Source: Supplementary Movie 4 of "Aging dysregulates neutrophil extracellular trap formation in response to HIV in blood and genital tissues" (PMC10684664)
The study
The authors take neutrophils from the blood and genital tissues of women of different ages, expose them to non-infectious HIV-like particles, and study how the cells detect the virus and release neutrophil extracellular traps (NETs, DNA fibres coated with antimicrobial proteins).

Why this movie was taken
It is part of the tests of intracellular calcium as a possible trigger of NET release, here in neutrophils purified from genital tissue. Red is Rhod-3 AM, a dye for cytosolic calcium; green is GFP-labelled HIV-like particles, too small to see singly at this magnification and visible only where many gather. Both are overlaid on a transmitted-light view. Single panel, IncuCyte time-lapse, 10x objective, 37°C. The clock runs from 0 to 2 h, probably about 3 min per frame (inferred from the frame count). No scale bar is visible.

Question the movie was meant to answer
Does intracellular calcium change in genital neutrophils after HIV stimulation, and if so, when and in which cells?

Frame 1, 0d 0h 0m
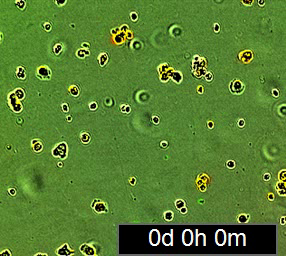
Human neutrophils purified from genital tissue are meeting GFP-labelled HIV-like particles, and Rhod-3 reports their cytosolic calcium. In other work, resting neutrophils hold this calcium near 100 nM. Many surface receptors raise it through phospholipase C and IP3, which empty the ER stores and open Orai channels in the plasma membrane. Calcium then supports the NADPH oxidase and PAD4, the enzyme that citrullinates histones and helps chromatin loosen into NETs. The experiment asks whether the particles engage this pathway, and in which cells. At about 3 min per frame, it would catch sustained rises better than brief spikes.

At time zero the population is already mixed. Most single cells are compact, rounded and low in Rhod-3, as expected of unstimulated cells, while several clusters and a few single cells are clearly bright. That early signal may reflect priming by tissue digestion and handling, dying cells with leaky membranes, or uneven dye loading; one intensity cannot separate these, so each cell must be judged against its own start. Some cells lie out of focus, probably still settling. A few small GFP specks, likely particle aggregates, lie free of cells; the diffuse background in that channel does not show binding. No NETs are evident, though no DNA dye is present to reveal them.

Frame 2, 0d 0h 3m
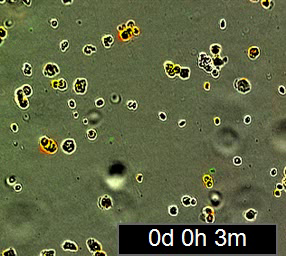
The neutrophils are still settling, and there is no population-wide calcium rise in these first 3 minutes. New cells, singly and in pairs, have appeared on the floor of the well, and one group has grown because fresh cells landed on it rather than because singles crawled in. Settling explains this interval better than active swarming would.

Most compact singles remain low in Rhod-3, and several groups that began bright stay so. One dimly labelled pair is now a strongly labelled cluster, but it also looks larger. Its calcium may have risen, or an already bright cell may have landed on it. Conversely, one large cluster has lost much of its signal. The background fell across the whole field, mostly in the GFP channel, which makes small intensity changes unreliable.

GFP specks lie in new places, one near a bright group. They may be the same aggregates drifting or new ones settling, and none is clearly bound. Calcium signalling therefore looks cell-specific so far, and cannot yet be tied to particle contact.

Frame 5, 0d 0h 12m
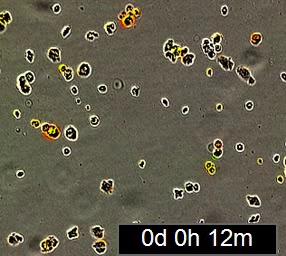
The neutrophils are now adhering and starting to change shape, mostly without a matching calcium rise. One rounded, Rhod-3-low single cell becomes lobed, stretches toward a neighbouring doublet and is star-shaped by 12 minutes; another becomes diamond-shaped, and a large body beside the big clump lengthens. Such shapes probably reflect actin-driven protrusion and integrin adhesion, which contact with plastic alone can trigger, so they do not establish a response to virus.

Calcium remains cell-specific. The brightest clusters persist, so their signal is sustained rather than a brief spike, and most low singles stay low. Now that the background has fallen, some bright cells prove to be mainly Rhod-3-positive, while others, including a bright group and several small bodies, light the GFP channel about equally with no particle mass on them. In these, autofluorescence or bound particles may contribute, so their brightness need not mean high calcium. One cell at the edge of the big clump gains Rhod-3 by 6 minutes and keeps it, a candidate rise, although it was darker and perhaps out of focus before.

One GFP aggregate stayed in place. A cell group came to rest against it by 6 minutes, yet the touching cell stays low in Rhod-3 while its partner is bright.

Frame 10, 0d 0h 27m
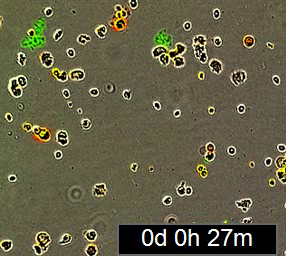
The neutrophils are now meeting GFP-labelled particles in bulk, and contact does not bring a visible calcium rise. One GFP aggregate larger than a cell arrives beside a Rhod-3-low group at 18 minutes and is lodged farther away by 21. A second lies on one side of the big clump at 21 minutes and against its other side from 24. The cells next to both stay largely low in Rhod-3, though brief spikes could be missed. Such sudden, mobile masses suggest floating material settling, probably clumped particles perhaps held by debris or mucus, rather than particles gathered by the cells or NETs.

A Rhod-3-bright cell appears on the first aggregate at 24 minutes and stays, but it arrived already labelled. Another bright cell, seen only at 24 minutes between two neighbours, was probably drifting through. The established bright clusters persist.

Shape change is reversible: the star-shaped cell stretches to its neighbouring doublet by 15 minutes, then detaches and rounds up by 24, so dynamic motility fits better than steady spreading.

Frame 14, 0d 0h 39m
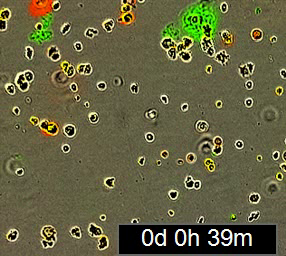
Some neutrophils are remodelling their edges while cytosolic calcium stays low. Near the big clump, one rounded cell elongates by 30 minutes, fans out by 36 and is spiky by 39, and its neighbour becomes angular and lobed. Two spread cells elsewhere pull back into compact shapes. This two-way change suggests shifting actin protrusion, contraction and adhesion rather than uniform spreading, and it needs no sustained visible Rhod-3 rise.

By 39 minutes, a much larger GFP mass has arrived over the column of cells beside the big clump, too suddenly for those cells to have collected it. Next to it, a previously Rhod-3-low single cell is replaced by a bright, irregular body. This is the best candidate so far for a contact-linked rise, but a bright cell may have landed on it; its persistence will help decide.

Neutrophils beside the older aggregates still show no clear rise. Other newly bright cells arrived already labelled, including one above the first aggregate.

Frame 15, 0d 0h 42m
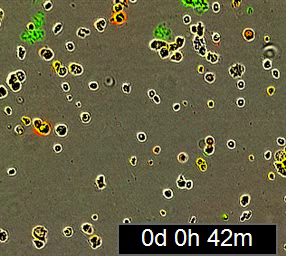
The contact-linked calcium candidate has not held up: where the bright, irregular body sat beside the largest GFP mass, there is now a Rhod-3-low cell with only a small labelled remnant. A brief rise that fell within 3 minutes is possible. A loose bright body lifting off is more likely, because the GFP mass moved away over the same interval and a similar bright body now lies farther out. The column of neutrophils uncovered by the mass stays low in Rhod-3 and keeps no obvious GFP, so this brief overlap led to neither a sustained rise nor visible bulk capture. The smaller aggregate remains against the big clump, where one cell shows faint new Rhod-3 signal, too weak to call yet.

Shape keeps changing without calcium. The spiky cell near the clump is smoother and more compact, and the angular pair has drawn into one rounded, ruffled body, probably through contraction and cell–cell adhesion. The longest-lasting bright clusters persist.

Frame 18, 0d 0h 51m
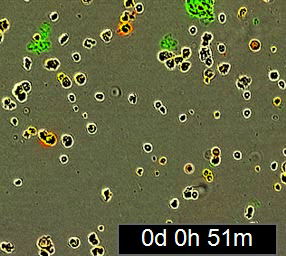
Neutrophils are crawling as well as changing shape, and two make contact with small Rhod-3-bright bodies. Near the column beside the big clump, a Rhod-3-low neutrophil moves against a stationary bright body by 45 minutes, then works around it. Beside the long-lasting bright cluster on the other side, a faintly labelled cell similarly joins a bright neighbour by 45 minutes, then becomes angular and star-shaped. Dying or damaged cells can attract neutrophils with ATP or leukotriene B4, so attraction is possible, but two contacts could be chance.

The second crawler looks brighter at 45 minutes and dimmer afterwards, perhaps a brief calcium rise, though spill-over from its neighbour is as likely. The faint rise in the big clump was not sustained. Neutrophils beside the GFP aggregates remain largely low.

A thin strand about one and a half cell widths long springs from the drawn-out tip of a Rhod-3-low pair at 45 minutes. It stays anchored there while its free part swings round, and at 51 its outer end meets a blurred body floating above. A membrane tether, a trapped fibre or a NET strand are all possible; without DNA dye, it cannot be called a NET.

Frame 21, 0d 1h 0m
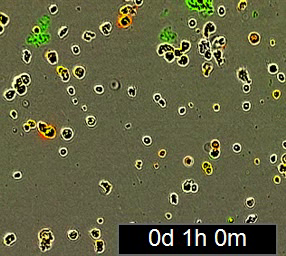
The neutrophils are gathering by active crawling, still without a sustained calcium rise. Beside the multi-cell group near the first GFP aggregate, a lobed Rhod-3-low cell stretches out and touches the group by 57 minutes, then rounds up against it. A spiky neighbour also moves alongside the column by 60, where the cell beside the small labelled remnant now looks broad and flattened. Integrin-based adhesion, perhaps with local signals such as leukotriene B4, could drive this small-scale clustering.

The crawler below the column now overlaps its Rhod-3-bright body. It may be engulfing a dying cell, but it could simply lie over it.

The GFP aggregates stay put and their neighbours remain low, while the long-lasting bright clusters persist.

The strand is still anchored to its Rhod-3-low pair at 54 minutes, bends down beside it at 57, and is gone by 60. A retracting tether or a flexible fibre that came loose fits better than an expanding NET.

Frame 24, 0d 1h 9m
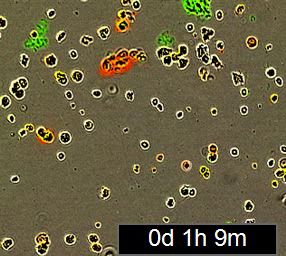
A raft of Rhod-3-bright cells has joined the neutrophils between 1h 6m and 1h 9m, landing on empty floor beside the big clump, where no cells had been gathering. Crawling neutrophils could not have assembled it in 3 minutes, so it almost certainly settled from the fluid already labelled. It is a delivery, not a calcium response seen starting here. Its cells may have sustained high calcium, or be dying and leaky in a clump from tissue preparation. A faint GFP trace at its edge is too weak to prove bound particles. The resident neutrophils nearby do not brighten, nor do those beside the GFP aggregates.

Residents keep remodelling. The broad cell beside the column rounds up by 1h 3m, leaving the labelled remnant outside it, so it had not engulfed that body. Its spiky neighbour stretches, compacts by 1h 6m and extends again. Below the first aggregate, a neutrophil and a small labelled body come to share one outline, perhaps early engulfment or just overlap.

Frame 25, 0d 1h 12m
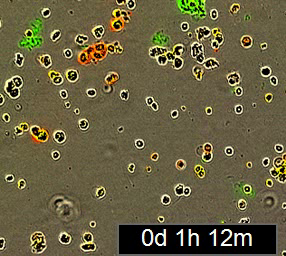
The Rhod-3-bright raft is still loose, which supports delivery from the fluid: relative to its neighbours, it has moved nearly two cell widths and come into sharper focus, resolving into packed, rounded cells. The faint GFP trace travelled with it, so some particles are probably attached to this clump. Its signal preceded any visible settling, so contact here did not start it. A separate bright cell now lies near its former position, perhaps shed from it or settled independently.

Another GFP cloud has arrived surrounding a small cell that remains low in Rhod-3, and neutrophils beside the established aggregates also stay low. Bulk particle contact therefore still fails to produce a visible sustained rise.

Below the first aggregate, the labelled body is again distinct at the neutrophil's edge, so overlap or adhesion now fits better than the early engulfment I suggested. Near the column, an angular neutrophil rounds up, another cell changes orientation, and a labelled pair, a small round body with a larger cell, has joined the cell with the remnant. It probably arrived already bright, with signal in both channels.

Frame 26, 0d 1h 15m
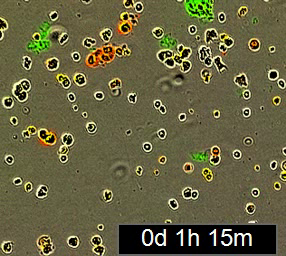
Neutrophils are crawling and remodelling, but no sustained calcium rise accompanies this. On the far side of the column beside the big clump, a compact cell stretches into a forked, tailed shape and a rounded neighbour spreads into a star, both low in Rhod-3. Within the clump, an elongated member rounds up.

The GFP cloud was only loosely in contact: the small cell it surrounded is now bare and still low in Rhod-3, with no visible bulk capture. A similar cloud now touches a pair, perhaps the same material drifting; one partner was already bright and the other stays low. A cell just below the cloud's old position looks slightly brighter inside, too weakly to call a response.

The raft has nearly stopped shifting among its neighbours, so it has probably settled, still bright. Several other cells have also landed, mostly Rhod-3-low, one of them right beside the second GFP aggregate, which makes it a useful test of fresh contact. Below the first aggregate, the neutrophil rounds up and its labelled body largely merges into its outline again, reopening engulfment without proving it.

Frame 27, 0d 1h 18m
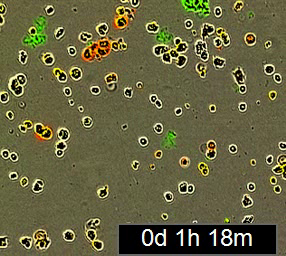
The neutrophils' motile cycle continues, with protrusion, contact and retraction all proceeding at low Rhod-3. Beyond the column, the forked, tailed cell has pulled in its tail and is blocky, while the star-shaped neighbour has elongated until its tip meets a small round cell. Opposite phases in nearby cells suggest each runs its own actin and myosin cycle, rather than all responding to one signal.

The GFP cloud has left the pair it touched, and a similar cloud now lies on open floor among single cells. Its partners are unchanged, one bright and one low, so this contact also produced neither a visible sustained rise nor clear bulk capture.

Near the lower edge, a rounded cell with a labelled interior is now angular and Rhod-3-low. Its calcium may have fallen as it spread, or an overlying labelled body may have left. The raft stays bright and in place, with its GFP trace still attached, supporting settlement.

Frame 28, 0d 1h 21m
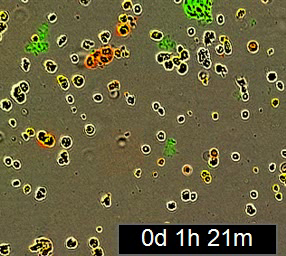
The neutrophils are still making and breaking contacts, mostly at low Rhod-3. Near the lower edge, a separate cell stretches into the neighbouring labelled pair, and all three become one irregular, faintly labelled mass. This is probably active adhesion, though dimming or brightening of one member cannot be read once they overlap. Beyond the column, the elongated cell narrows while its tip stays on the small round cell, and the blocky one pushes out a new protrusion.

One new calcium candidate is the neutrophil that landed beside the second GFP aggregate by 1h 15m: it now shows stronger Rhod-3 and a smoother, oval outline. Its GFP channel brightens with it, so bound particles, autofluorescence or a thicker cell could explain the change as well as calcium, and it must persist to count. That aggregate's other neighbours do not follow it.

Below the first aggregate, a labelled body and its neutrophil again share one outline. The GFP cloud barely moved among its neighbours, so it may have settled, and the raft remains bright and in place.

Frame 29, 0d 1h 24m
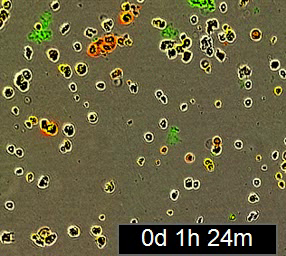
The neutrophils' contacts are proving reversible, with cells pulling in protrusions and rounding up while Rhod-3 stays mostly low. Near the lower edge, the irregular mass resolves into rounded cells still touching each other, so they had adhered without merging. Beyond the column, the elongated cell lets go of the small round cell and draws into a broad, ruffled body. Its blocky neighbour has become angular and moved up against the column. Actomyosin contraction and release of adhesions would explain both.

The calcium candidate beside the second GFP aggregate has held its signal, which now fills more of a lobed outline. The GFP channel still matches it, so persistence alone does not make this a calcium rise.

An angular, dim cell toward the lower edge is now round with a labelled interior. Its calcium may have risen, but rounding also thickens the cell and concentrates dye signal.

Below the first aggregate, the labelled body stands out again from its neutrophil, favouring adhesion over engulfment. The raft and settled GFP cloud are unchanged.

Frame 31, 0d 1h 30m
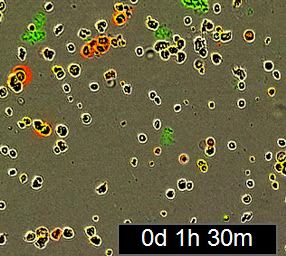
Two strong new Rhod-3 signals have joined resident neutrophils since 1h 27m, but neither is clearly a calcium rise in those cells. On the side beyond the first GFP aggregate, a low trio gains an intense, blurred disc, wider than one cell and off-centre from its upper member. A labelled cell still settling onto the trio, above focus, fits best; blurred bright bodies were passing elsewhere at 1h 27m. A real rise or dye leaking from a rupturing cell is less likely, and spill-over prevents reading the cells beneath.

Near the lower edge, a bright, irregular cell appears between a loosening group and its rounded neighbour. It may have landed, or be a member that crawled out and brightened. No visible GFP mass touches either signal.

The rounded cell with a labelled interior is pointed and dim again, supporting thickness as a cause of its changing signal. Another neutrophil tapers, then rounds up within 6 minutes at low Rhod-3. The candidate beside the second GFP aggregate keeps its moderate signal in both channels, now about 9 minutes old, while the cells around it stay mostly low. The raft persists.

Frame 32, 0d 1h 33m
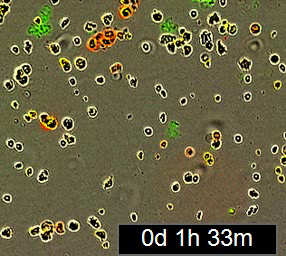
The trio of neutrophils on the side beyond the first GFP aggregate still has low Rhod-3: the intense disc over them has vanished, leaving three dark, intact cells in much the same arrangement. A labelled body passing above focus fits best, so my suggestion that it was settling onto them was wrong. A brief calcium spike is less likely, since the disc was off-centre and wider than a cell. A broad, faint Rhod-3 haze over another part of the floor probably comes from more labelled material high in the fluid.

The candidate beside the second GFP aggregate has faded in both channels as it rounds into a dark, compact cell. Its signal lasted about 9 minutes, from 1h 21m to 1h 30m, too unspecific to call a calcium response to the particles.

The bright cell near the lower edge persists, slightly dimmer and narrower, so its signal is sustained, but its origin remains unknown.

A lobed neutrophil beyond the raft has compacted, and its interior looks more labelled. Its calcium may have risen, but rounding thickens the cell, and a blurred body now lies beside it. Near the column, another neutrophil stretches and roughens at low Rhod-3. Other cells beside the GFP aggregates show no clear rise.

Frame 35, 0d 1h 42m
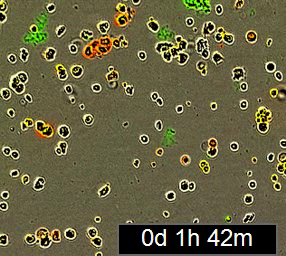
The neutrophils keep remodelling at low Rhod-3, while another labelled clump is delivered from the fluid. The clump of small rounded cells appears on previously empty floor, well beyond the column, by 1h 39m. It holds its form and place at 42, with a larger, darker-centred cell at one end. It arrived too quickly to have assembled by crawling, so its signal was probably present before it landed; it may be the material behind the earlier haze. Its overlay suggests signal in both channels, perhaps from bound particles or autofluorescence of dying cells.

The ruffled neutrophil beyond the column stretches by 1h 36m, broadens by 39 and draws back into a ruffled block by 42. A cell beside the big clump turns angular and then smooth again. Actin protrusion and myosin contraction probably drive both.

The compacted neutrophil near the raft now has a darker interior, so its possible calcium rise was not sustained. The bright cell near the lower edge and the raft persist, while neighbours of the GFP aggregates stay largely low.

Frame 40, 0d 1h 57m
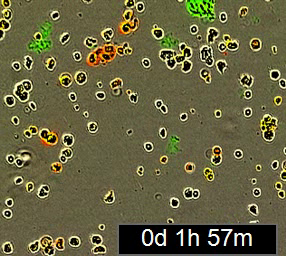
Below the first GFP aggregate, the neutrophil has probably now engulfed its Rhod-3-labelled body or wrapped around it. The body sits at the cell's edge at 1h 42m, merges into its outline by 48, and then lies off-centre inside one large, round contour through 57. Earlier mergers came apart within about 3 minutes; this one has lasted roughly 9, so engulfment now fits better than the adhesion I favoured, although a body lying on top is not excluded. The label inside is most likely the body's own, not a calcium rise in the neutrophil.

Another bright body arrives already labelled beside a small low pair at 45 and soon lies just apart from it; the pair stays low. Beyond the column, the ruffled neutrophil stretches, becomes spiky, and contracts again by 57, still at low Rhod-3.

The raft and delivered clump persist, and neighbours of the GFP aggregates remain largely low. Nearly two hours in, no population-wide or contact-linked sustained calcium rise is visible, though brief spikes could be missed.

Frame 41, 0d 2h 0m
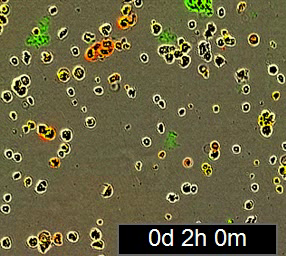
The neutrophils end the 2 hours still motile, with no field-wide calcium rise. At low Rhod-3, the tailed cell beside the column draws in its tail and rounds up, a compact cell near the lower edge pushes out lobes into a star, and the ruffled neutrophil beyond the column becomes ragged again. Actin protrusion and myosin contraction probably alternate cell by cell, which shows these cells are still alive and active.

Below the first GFP aggregate, the labelled body stays inside its neutrophil's round contour, now for about 12 minutes, which modestly strengthens engulfment. Another cell closer to the aggregate broadens and shows its label more centrally; shape change alone could explain this.

The raft and delivered clump stay bright, while most neighbours of the GFP aggregates stay low. Sustained signal therefore marks particular cells, many labelled on arrival, rather than particle contact. Brief spikes, responses to unseen single particles, and NET release remain untested here.

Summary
Neutrophils can detect stimuli through receptors that release stored calcium and open Orai channels; calcium then supports oxidase and PAD4 activity, which can lead to NETs. Here the genital neutrophils were mixed from 0h 0m: most were low in Rhod-3, while some clusters and single cells were already bright. They settled, and by 12 minutes some were adhering and changing shape. GFP-labelled particle masses arrived from 18 minutes, with a large one at 39 minutes, and most cells touching them stayed low. Through 2h 0m, individual cells stretched, crawled, touched neighbours and rounded up, probably by alternating actin protrusion and myosin contraction, without a matching sustained rise. Much of the new Rhod-3 signal came with material from the fluid: a bright raft by 1h 9m, settled by 1h 15m, and another clump by 1h 39m. An intense disc over a low trio at 1h 30m was gone by 1h 33m. The labelled share stayed near 24–30% from 3 minutes onward while settling raised the number of cells in view from about 60 to 90. Sustained signal thus marked particular cells, many labelled on arrival, rather than a shared response. Many of these lit both channels, so their brightness is not purely calcium.

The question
Answered for sustained rises, only partly for brief ones. I saw no population-wide calcium rise and no convincing sustained rise linked to visible particle contact over 2 hours. Of 26 stationary bodies that began low, 23 stayed near their starting level, and the others changed only slightly. The best contact-linked candidate, at 39 minutes, was gone by 42, and a weak rise at 42 minutes faded. A cell that landed beside the second GFP aggregate brightened from 1h 21m to 1h 30m, but equally in the GFP channel, and faded by 1h 33m. In the study's companion movie of blood neutrophils, about 60% of cells already carry Rhod-3 in its first frame, and the share does not climb afterwards; display settings may differ, but the contrast fits a tissue difference. A review of this work reports that blood neutrophils sense the HIV envelope with a rapid calcium signal, while genital neutrophils rely mainly on TLR8 for early NETs [PMC13211738]. The movie cannot exclude spikes shorter than 3 minutes, a response before the first frame, small rises, or responses to unseen single particles. It has no unstimulated control or ionophore-positive control, and dye loading is uneven.

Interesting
1. Larger, lobed cells remodel repeatedly, while many small, round ones hardly change from 0h 42m to 2h 0m, and several of these light both channels. They could be dying neutrophils or contaminating cells such as eosinophils, which autofluoresce near 520 nm [PMC11617454]. The contrast is fairly clear, its cause unknown. Test: image cells without dye or particles, then stain for CD66b, CD3, Siglec-8, annexin V and viability.

2. Below the first GFP aggregate, a labelled body repeatedly meets a neutrophil, then stays within its outline from 1h 48m to 2h 0m. This could be engulfment of a dying cell or fragment. Confidence is low to moderate, since overlap is possible. Test: confocal z-stacks with a pH-sensitive target dye, with and without cytochalasin D.

3. GFP masses stay beside motile neutrophils for over an hour without obvious bulk uptake. Clumped virus, perhaps in mucus or debris, may be poorly recognised or too large to engulf. Confidence is moderate for bulk uptake and low for the cause. Test: compare dispersed and aggregated particles, with opsonisation, DNase or mucolytic treatment, and measure internalised GFP.

